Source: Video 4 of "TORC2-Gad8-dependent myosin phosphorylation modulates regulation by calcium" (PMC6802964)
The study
The authors study Myo1, the only class one myosin of Schizosaccharomyces pombe, which works at sites of endocytosis and cell growth. They ask how phosphorylation of its neck region and calcium affect it and its light chains, using biochemistry and live imaging. The cell has two calmodulin-like proteins, Cam1 (a typical calmodulin) and Cam2.

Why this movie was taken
To follow both proteins at once in the same living cell. The strain is cam1.mCherry cam2.gfp, with no myosin mutation. Red is Cam1-mCherry, green is Cam2-GFP; yellow means both signals overlap. It is a single panel of one cell on a lectin-coated coverslip, at 23°C. Two-colour TIRF microscopy lights only a thin layer next to the coverslip, so a spot moving deeper into the cell fades or disappears. The caption gives 20 frames per second; the printed clock runs from 0 to 49.64 s. Scale bar 2 µm.

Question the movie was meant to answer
When is each of the two proteins present at individual endocytic sites, relative to the other, and how do the spots of each behave over time?

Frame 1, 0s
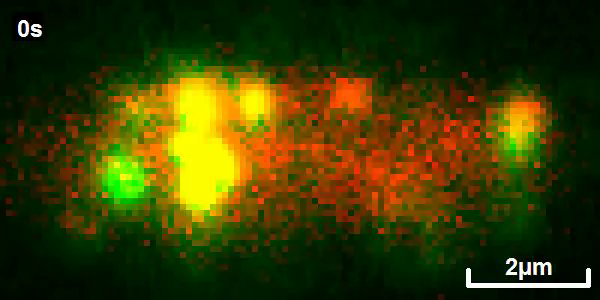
Fission yeast takes up membrane at cortical actin patches, where branched actin and the motor Myo1 help bend the plasma membrane inward against high turgor and release a vesicle. In other work, Myo1 builds up before the membrane moves in and stays non-motile while the actin network moves inward (PMC6908435). Its lever-like neck is stiffened by calmodulin-type light chains. Cam1, a typical calmodulin, also sits at the spindle pole and serves other partners; its endocytic spots last about ten seconds (PMC9303947). Cam2 is more specialised, and whether it travels with Myo1 throughout is less obvious. Tagging both in an otherwise normal cell tests whether they come and go as one unit.

The cell already has sites in different states. Near one end, a crowded cluster carries both proteins, probably several patches too close together to resolve, and too saturated to show their ratio. Nearer that tip, one spot is rich in Cam2 with little Cam1; mid-cell, another is strong in Cam1 with only weak Cam2. At the opposite end, the two signals overlap but are slightly offset, perhaps two neighbouring structures. Cam1 also forms a diffuse haze through the cell, consistent with a large soluble pool, while Cam2 is mostly confined to spots. So the two proteins are not held in one fixed ratio, but one frame cannot say which arrives or leaves first.

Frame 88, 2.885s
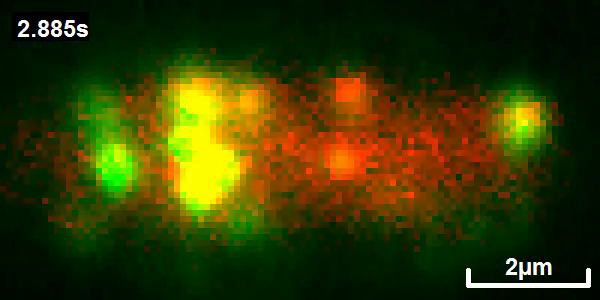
Cam1 and Cam2 are assembling together at a new mid-cell site. A Cam1 spot emerges from the haze between 0.5 and 1 s and strengthens in place; a weak, compact Cam2 spot lies on it by about 1 s and grows several-fold by 2.9 s. This early Cam2 is easy to miss because Cam1 is displayed more strongly. A shared start within a few tenths of a second is what two light chains arriving on the same Myo1 should look like. Myo1 itself is not labelled, however, and other partners are possible. The older Cam1-rich spot beside it stays put, with weaker Cam2 at the same place.

Elsewhere Cam2 behaves differently. The Cam2-rich spot near the crowded tip wanders by a fraction of a micrometre and retains little Cam1. At the opposite end, a Cam2-rich spot first sits clearly apart from Cam1, then shifts back until they overlap, supporting two separate neighbouring structures. Such mobility suggests that some Cam2 is on internalised patches or vesicles no longer anchored by Myo1.

One small spot beside the cluster dims, its Cam2 falling from about 2.6 s and its Cam1 within the next half second, so not every site follows a simple Cam1-leaves-first order.

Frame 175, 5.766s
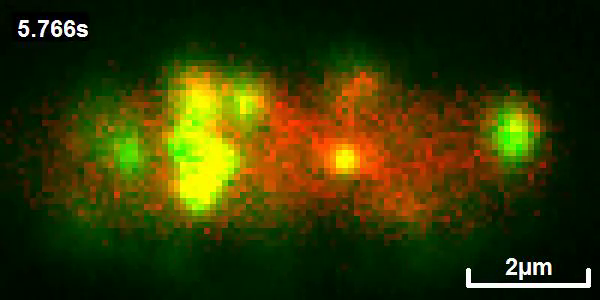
Cam2 keeps accumulating at a site where both proteins have been present since about 1 s. At the mid-cell spot nearer the long axis, Cam2 rises steadily until it is strong at 5.8 s, without visible movement. Cam1 is already near the top of the display range, so its own build-up cannot be compared; the spot seems to pass from Cam1 to both near 4.3 s only because Cam2 has then grown enough to show against Cam1. This gradual growth in place is expected of a maturing patch still anchored at the membrane, with both light chains probably on Myo1. The neighbouring Cam1-rich site, nearer the cell side, fades: its weak Cam2 falls away by about 4.5 s and its Cam1 more slowly, so the amount of Cam2 reached differs greatly between sites.

At the far end, Cam2 becomes dominant and shifts slightly inward, leaving weak Cam1 on its tip-facing edge, as expected if Cam2 moves in with a patch while Cam1 stays behind or is lost. Near the crowded tip, the mobile Cam2 spot briefly elongates into two, then dims; disassembly or movement out of the TIRF layer could explain this. Beside the cluster, Cam2 appears within half a second, fast enough to suggest a patch moving into view.

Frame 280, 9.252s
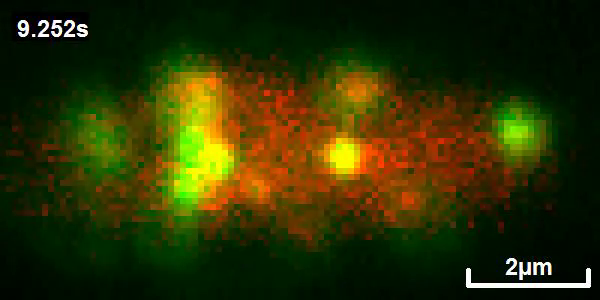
A site in the crowded cluster now comes apart, with Cam2 moving away and Cam1 staying behind. Both proteins are strong there until about 7.6 s. By 8.4 s a compact Cam2 spot has shifted about 0.4 µm toward the nearby tip, before moving back against the cluster by 9.3 s. Cam1 holds its place until about 8.7 s and then fades within half a second. This is what internalisation should look like if Cam1 stays on Myo1 at the membrane and Cam2 rides inward on the patch; in other work fission yeast Myo1 remains non-motile while the actin network moves in (PMC6908435). A neighbouring Cam2 structure moving past cannot be excluded in such crowding.

At the mid-cell site, by contrast, Cam2 strengthens further until about 8 s with Cam1 still strong and no movement, so it is probably still anchored and assembling.

The mobile Cam2 near the tip brightens again as two spots, which come together and then fade by 8.1 s. That recovery favours movement through the TIRF layer over simple disassembly for its earlier dimming. The far-end Cam2 spot persists with little Cam1.

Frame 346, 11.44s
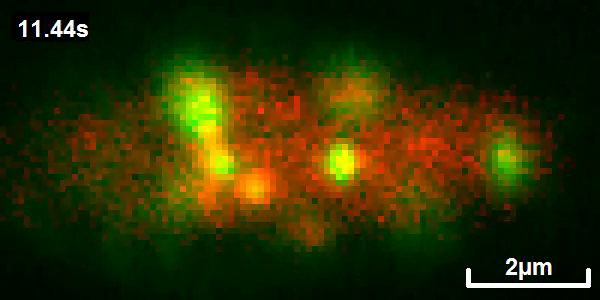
Both proteins are now building up at another site, again starting together. Just mid-cell of the crowded cluster, a faint Cam1 spot strengthens steadily in place from about 9 to 11.4 s; a weaker Cam2 spot is already on it by 9.2 s and grows alongside, as expected if Myo1 is accumulating on the membrane with both light chains.

The older mid-cell site may be entering its next phase. Cam1 and Cam2 were both strong there until about 10 s; afterwards Cam2 increasingly dominates while the spot barely moves. Cam1 is probably starting to leave before the patch does, although saturation hides the exact ratio.

In the cluster, a Cam2-rich spot separates from a site carrying both proteins by 10.7 s, with little Cam1, and is gone by 11.4 s. The site it left shrinks and loses both signals. Cam2 also rises quickly at the cluster's other end, where Cam1 had been relatively stronger, by recruitment or by a patch arriving. The far-end Cam2 spot dims as it drifts about half a micrometre across the tip, again without anchored Cam1.

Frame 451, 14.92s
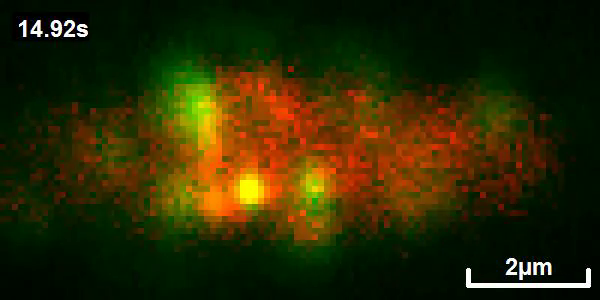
The mid-cell site now completes its cycle: Cam1 leaves first, then Cam2 moves off. The site stays nearly in place until about 12.6 s, while Cam1 falls and Cam2 stays strong. Cam2 then drifts, jumps between 13.7 and 14.3 s and dims sharply, ending about 0.6 µm away. At this isolated site, therefore, Cam1 drains before departure, unlike the cluster site where it stayed behind: Myo1 probably releases Cam1 or disperses with it, while Cam2 travels on the internalised patch. The later fading of Cam2 could be departure from the TIRF layer, Cam2 loss, or both.

The newer site beside the cluster continues to mature. Its Cam2, present since about 9.2 s, climbs steadily and becomes strong from about 12 s, and neither protein moves before saturation at 14.9 s. As at the mid-cell site, Cam2 takes about five seconds to build up.

The far-end Cam2 spot largely disappears after 12.6 s. Near the cluster, another Cam2-rich spot appears at 14.3 s and fades within 0.6 s, probably a mobile patch crossing the layer.

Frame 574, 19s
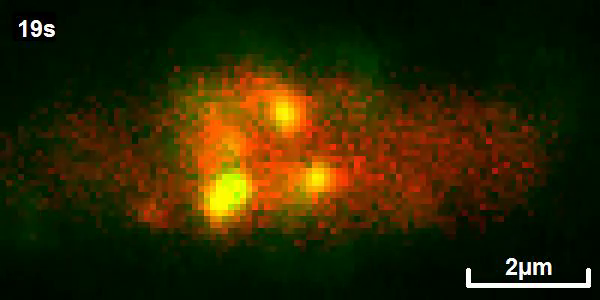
A third site now repeats the shared start. Across the cell from the saturated site, a Cam1 spot is distinct by 15 s and a weak Cam2 spot lies on it by about 15.5 s; Cam2 then rises steadily until it is strong at 19 s, all in place. Cam2 therefore arrives within a second of Cam1, and several seconds pass while it builds up, probably with Myo1 on an anchored patch.

The saturated site beside the cluster enters its exit phase. It holds still until 17 s, then Cam2 begins to dominate and the spot shifts about 0.3 µm into a neighbour that has itself gained Cam2 on existing Cam1. That resembles internalisation, but their overlap hides Cam1's final loss.

Mid-cell, the dimmed Cam2 signal recovers by 15.6 s, so its fading was probably not simple disassembly. A new Cam1 spot has meanwhile formed right beside it, distinct from about 15 s. By 17.3 s a mobile Cam2-rich spot separates and then fades, while the Cam1-containing site stays, with its own Cam2 growing. The site left behind is therefore probably a younger neighbouring patch, not a spent base.

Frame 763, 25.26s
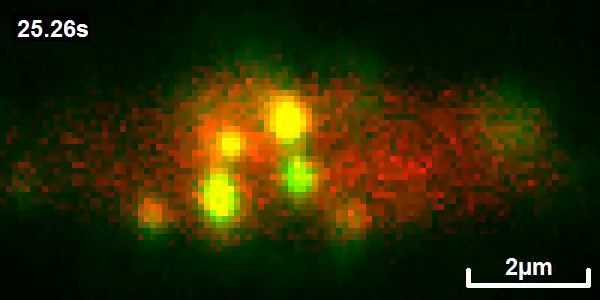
Each patch runs on its own clock, and the mid-cell site now enters its exit phase. Cam1 and Cam2 are both strong there until 22.2 s; Cam2 then dominates, and by 25.3 s the spot is mostly Cam2 and has shifted about 0.3 µm. This supports reading it as a younger patch at 19 s, and again suggests that Cam1 leaves before Cam2 moves inward.

The third site, with Cam1 visible since about 15 s, stays put and keeps both proteins, saturated, for about ten seconds. That resembles the known residence of Cam1 at endocytic patches, about ten seconds (PMC9303947).

New patches are starting. Between the older sites, a spot grows out of a Cam1-rich area, with weak Cam2 already distinct at 19 s and strong by about 22 s. Two weaker sites near the cell side, one distinct from about 19.5 s and the other from about 23.5 s, also show Cam1 and Cam2 together, each gaining both slowly. The pace and final amount vary, but the shared start does not.

The large Cam2-rich site persists, probably as overlapping patches. A diffuse Cam2 glow at the far end probably comes from a patch deeper in the cell.

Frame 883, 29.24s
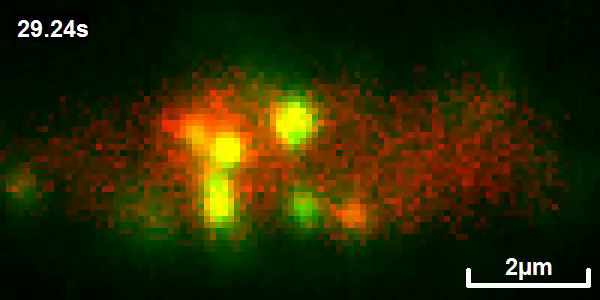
The mid-cell patch now finishes its exit, and Cam2 outlasts Cam1 again. Cam2 holds at the site until 26 s, then the site empties by 26.6 s without visible residual Cam1; a dimmer Cam2 spot appears about 0.6 µm away by 27.3 s and wanders, fading and recovering. It is probably the internalised patch moving in and out of the TIRF layer, although the gap prevents certain identification.

A weak site near the cell side, beside the large Cam2-rich site, shows the same exit order: Cam2 prevails over Cam1 by 28 s, then both become faint. Low protein content therefore does not prevent the sequence. Its counterpart farther along the cell side stays in place with both proteins, Cam1 still gaining and Cam2 remaining weak, so it never reaches the Cam2 level of its neighbours in this interval.

The third site, after about 14 s, begins to show a Cam2-rich edge, probably starting its exit. Near the strengthening site between the older ones, Cam1 builds up from about 26.5 s and a small Cam2 spot is distinct on it by 28 s. At the crowded tip, a weak immobile spot carries both proteins.

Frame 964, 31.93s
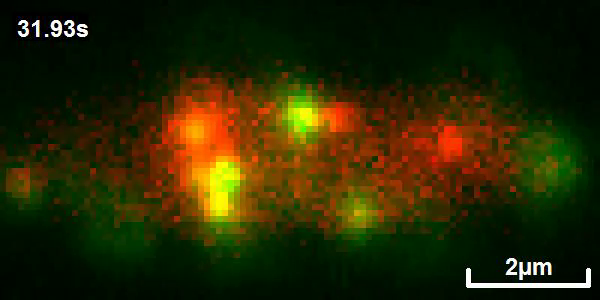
Two older patches now exit in different ways, while the cell starts new ones. At the third site, Cam1 falls first: both proteins are strong at 29.2 s, but by 31 s Cam2 dominates a smaller, dimmer spot that has barely moved. Cam1 loss therefore begins before visible departure, about 15 s after Cam1 appeared.

The patch between the older sites, begun near 19 s, instead shifts about 0.4 µm into its Cam2-rich neighbour from about 30.2 s, becoming richer in Cam2 and leaving Cam1 signal behind. That fits internalisation away from a Myo1-bearing base, although surrounding Cam1 sites could supply that residue.

The free Cam2 spot travels about 0.6 µm toward the long axis with little Cam1 and is gone by 31 s, probably by leaving the TIRF layer or disassembling. The slow cell-side site weakly gains Cam2 as its Cam1 falls.

Two new Cam1 spots emerge from about 31 s. The one toward the far end already has a faint Cam2 spot of its own by about 31.6 s, again a near-simultaneous start; beside the third site, its neighbour's Cam2 glow would hide any early Cam2.

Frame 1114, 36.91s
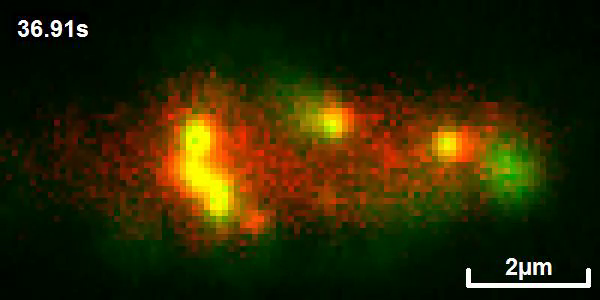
Several sites are now maturing together, with Cam2 accumulating in place beside Cam1. The far-end-side spot gives the cleanest case: Cam1 and faint Cam2 appeared there within about half a second of each other near 31.5 s, Cam1 soon reached a plateau on the display, and Cam2 rose steadily until both are strong by 36.9 s without obvious movement. The spot looks Cam1-first until about 34 s only because Cam2 is still low. The spot beside the third site follows similarly, although Cam2 spreading from its neighbour hides the arrival time. In the cluster, two Cam1-rich sites gain Cam2 in place, the upper one slowly from the weak Cam2 it has had since about 28 s.

The third site finishes dispersing: its Cam2 dims sharply by 33.6 s, shifts slightly and lingers as a weak haze, probably a patch leaving the TIRF layer. The slow cell-side site also loses Cam1 before its last Cam2 fades, near 36 s.

A new Cam1 spot beside the cluster builds from about 34.4 s, still without distinct Cam2. It is the one candidate here for a real Cam2 delay, although the bright cluster could mask weak Cam2. The diffuse far-end Cam2 wanders a net 0.6 µm inward with little Cam1, as expected of an unanchored patch.

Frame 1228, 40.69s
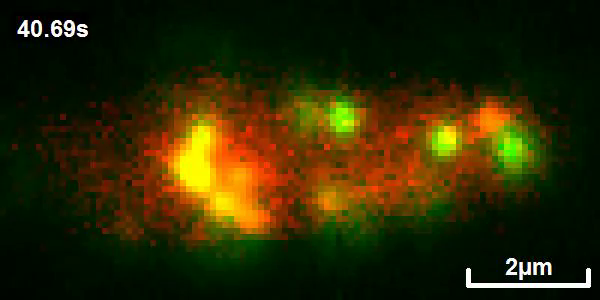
Two patches that began together near 31 s now start to leave, and Cam1 again goes first. Beside the former third site, both proteins are strong until about 38.2 s; Cam1 then drains away until Cam2 dominates by 40.7 s, with a shift of only about 0.2 µm. The far-end-side patch loses Cam1 over almost the same period, from about 39 s, and has lost roughly two-thirds by 41 s while its Cam2 stays strong in place. Cam1 loss thus begins about eight seconds after its appearance, against roughly 15 s at the third site, so residence varies. Bleaching of mCherry is an unlikely cause, because Cam1 is strengthening elsewhere at the same time.

At the far tip, a Cam1 spot emerges from about 37 s and is distinct by 38.5 s. Cam2 of its own can be made out by about 40.5 s, once the neighbouring Cam2 structure dims; earlier Cam2 would have been hidden. That neighbour sharpens and brightens, dims at 40.1 s and recovers with little Cam1, as expected of a patch moving in depth.

The Cam1 site beside the cluster shows Cam2 by about 38 s, nearly four seconds after Cam1, the only apparent long delay. A weak mid-cell site instead carries a small Cam2 spot from about 37 s, together with its Cam1, and both persist to 40.7 s.

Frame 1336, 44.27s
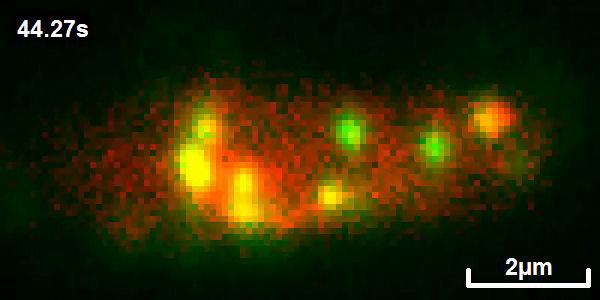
The two patches that began together near 31 s are now both past their Cam1 phase. The far-end-side patch keeps only a weak Cam1 residue until about 42.5 s, is almost purely Cam2 by 43 s and shifts about 0.2 µm inward. Its partner beside the former third site keeps a compact Cam2 spot for over 3.5 s with little Cam1, drifting only about 0.25 µm. Cam2 therefore does not need sustained Cam1, and probably Myo1, to stay on a patch, and Cam1 loss does not trigger immediate departure.

Younger sites are still gaining Cam2 in place. At the far tip, Cam2 keeps rising on Cam1 while the mobile Cam2 beside it fades, so spillover is unlikely. The weak mid-cell site also strengthens in both proteins after a neighbouring Cam2 haze disperses, supporting true recruitment.

In the cluster, the lower Cam1-rich sites gain Cam2, while an upper spot is briefly Cam2-rich, though crowding obscures its origin.

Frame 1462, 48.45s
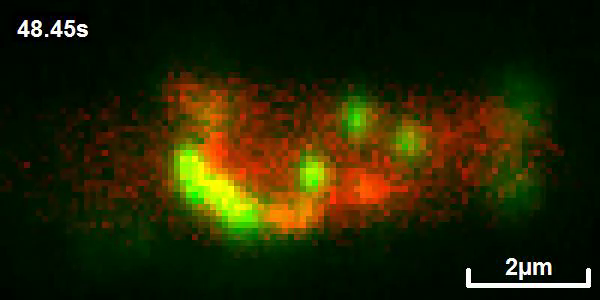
Two more patches exit, by somewhat different routes. At the far tip, Cam1 and Cam2 are both strong at 45.7 s; Cam2 starts to fall first, lies slightly inward of Cam1 by 46.4 s and has lost its compact form by 46.8 s, while Cam1 stays in place and fades about half a second behind it, leaving a weak haze. This fits a patch leaving the membrane while some Cam1, probably with Myo1, stays behind, so Cam1 need not be lost before departure. The diffuse Cam2 drifts along the tip and sharpens again about 0.9 µm away by 47.5 s, probably the same patch dipping out of the TIRF layer and returning, though another patch is possible. The mid-cell patch becomes Cam2-rich in place by 47.8 s, then jumps about 0.4 µm inward.

Assembly continues: beside that patch, Cam1 gathers from about 47.2 s with a faint Cam2 spot by 48.2 s, while the strip along the cell side keeps gaining both proteins, Cam1 far more visibly than Cam2.

The two patches begun near 31 s still carry Cam2, one drifting about 0.4 µm inward, as both dim. In the cluster, Cam2 increasingly dominates, but the sites run together.

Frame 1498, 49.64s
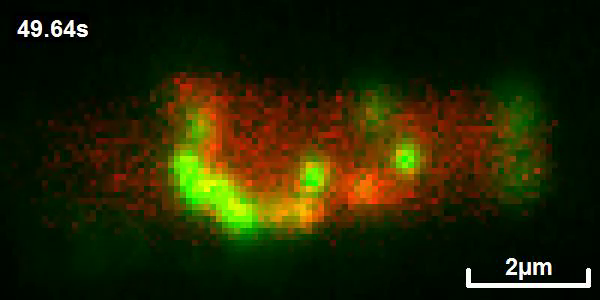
Two patches that started together near 31 s now part ways. Beside the former third site, the Cam2 spot collapses into a faint haze within about 0.4 s, too abrupt for slow unloading alone, so it probably left the TIRF layer. Its far-end-side partner does the reverse: its Cam2 sharpens and brightens by 48.8 s, then the spot shifts about 0.2 µm with little Cam1. Its earlier dimming was therefore probably movement in depth, and Cam2 is still on the patch about 18 s after Cam1 first appeared there.

The newest Cam1 site holds still with a small, growing Cam2 spot on it, about a second behind Cam1 at most. The cell-side strip keeps gaining Cam2 on its Cam1, and Cam2 returns on the upper arm of the cluster from about 49 s, where Cam1 is now only weak.

Across the movie, the resolvable sites mostly follow one course: Cam1 and Cam2 appear within about a second of each other, Cam2 builds up over several seconds, then Cam1 is lost, either before the patch moves or by being left behind, while Cam2 persists on a patch that becomes mobile. The two may therefore arrive together on Myo1 but do not leave as one unit, though unlabelled Myo1 leaves their binding partners unproven.

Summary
Fission yeast internalises membrane at actin patches, where Myo1 works at the plasma membrane with calmodulin-like light chains on its neck. This cell ran many such patches asynchronously. At most resolvable sites, Cam1 and Cam2 appeared in place within about a second of each other, Cam2 built up over several seconds, Cam1 was then lost, and Cam2 persisted on a patch that usually became mobile. The mid-cell site shows the sequence best: both proteins from about 1 s, Cam2 rising until about 8 s, Cam1 falling from about 10 s, and Cam2 moving off by 14.3 s. Two patches that began near 31 s had a similar course, both losing most of their Cam1 by about 41 s; one still carried Cam2 at 49.6 s. Mobile Cam2 spots dimmed and recovered, as expected of internalised patches crossing the TIRF layer. Cam1 probably reports Myo1 at the membrane, which other work finds to be non-motile (PMC6908435), while Cam2 apparently stays with the patch after internalisation begins.

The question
The movie shows a shared arrival and a separate departure, but the mechanism only partly. At isolated sites Cam2 is detectable within about a second of Cam1; the merged picture suggests a longer Cam2 delay because Cam1 is displayed more strongly and quickly saturates, while Cam2 is still weak. Sub-second order and the early ratio cannot be judged. One crowded site, near 34–38 s, may have a real Cam2 delay of nearly four seconds. Both overlap for several seconds; Cam1 spots build up and fade largely in place, whereas Cam2 spots start there and often move. Arrival is clearest at 0.5–5.8 s and 31–36.9 s, and separation at 11.4–14.9 s and 38–44.3 s. Exit takes two forms: at most isolated sites Cam1 drains before the patch moves, but at a cluster site (7.6–9 s) and at the far tip (46–47 s) Cam2 moved off first and Cam1 faded in place within about a second. Crowding, saturation and movement in depth blur exact lifetimes. With Myo1, actin and the membrane unlabelled, binding partners and internalisation itself remain inferred, from one cell.

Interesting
1. Cam2 remained on one mobile patch about 18 s after Cam1 first appeared there, with little Cam1. Cam2 may arrive on Myo1 and then bind another patch component. Confidence is moderate; imaging Cam2 with Myo1 and an actin-patch marker, then in cells lacking Myo1, would test this.

2. Cam1 began to decline after about eight seconds at several sites but 15 s at another. Patches may leave on reaching sufficient actin force or coat maturity rather than after a fixed time. Confidence is low to moderate, because the long-lived spot enlarged and shifted slightly and could be two overlapping patches; tracking many isolated patches with a coat marker and varying turgor would help.

3. New sites repeatedly formed in and beside the crowded cluster while individual patches came and went, and some departing spots ran into neighbours. This could be an endocytic hotspot, perhaps with patches meeting or sharing actin. Confidence is low, since TIRF flattens depth; fast three-dimensional imaging with polarity and endosome markers could distinguish hotspots and true contact from chance overlap.

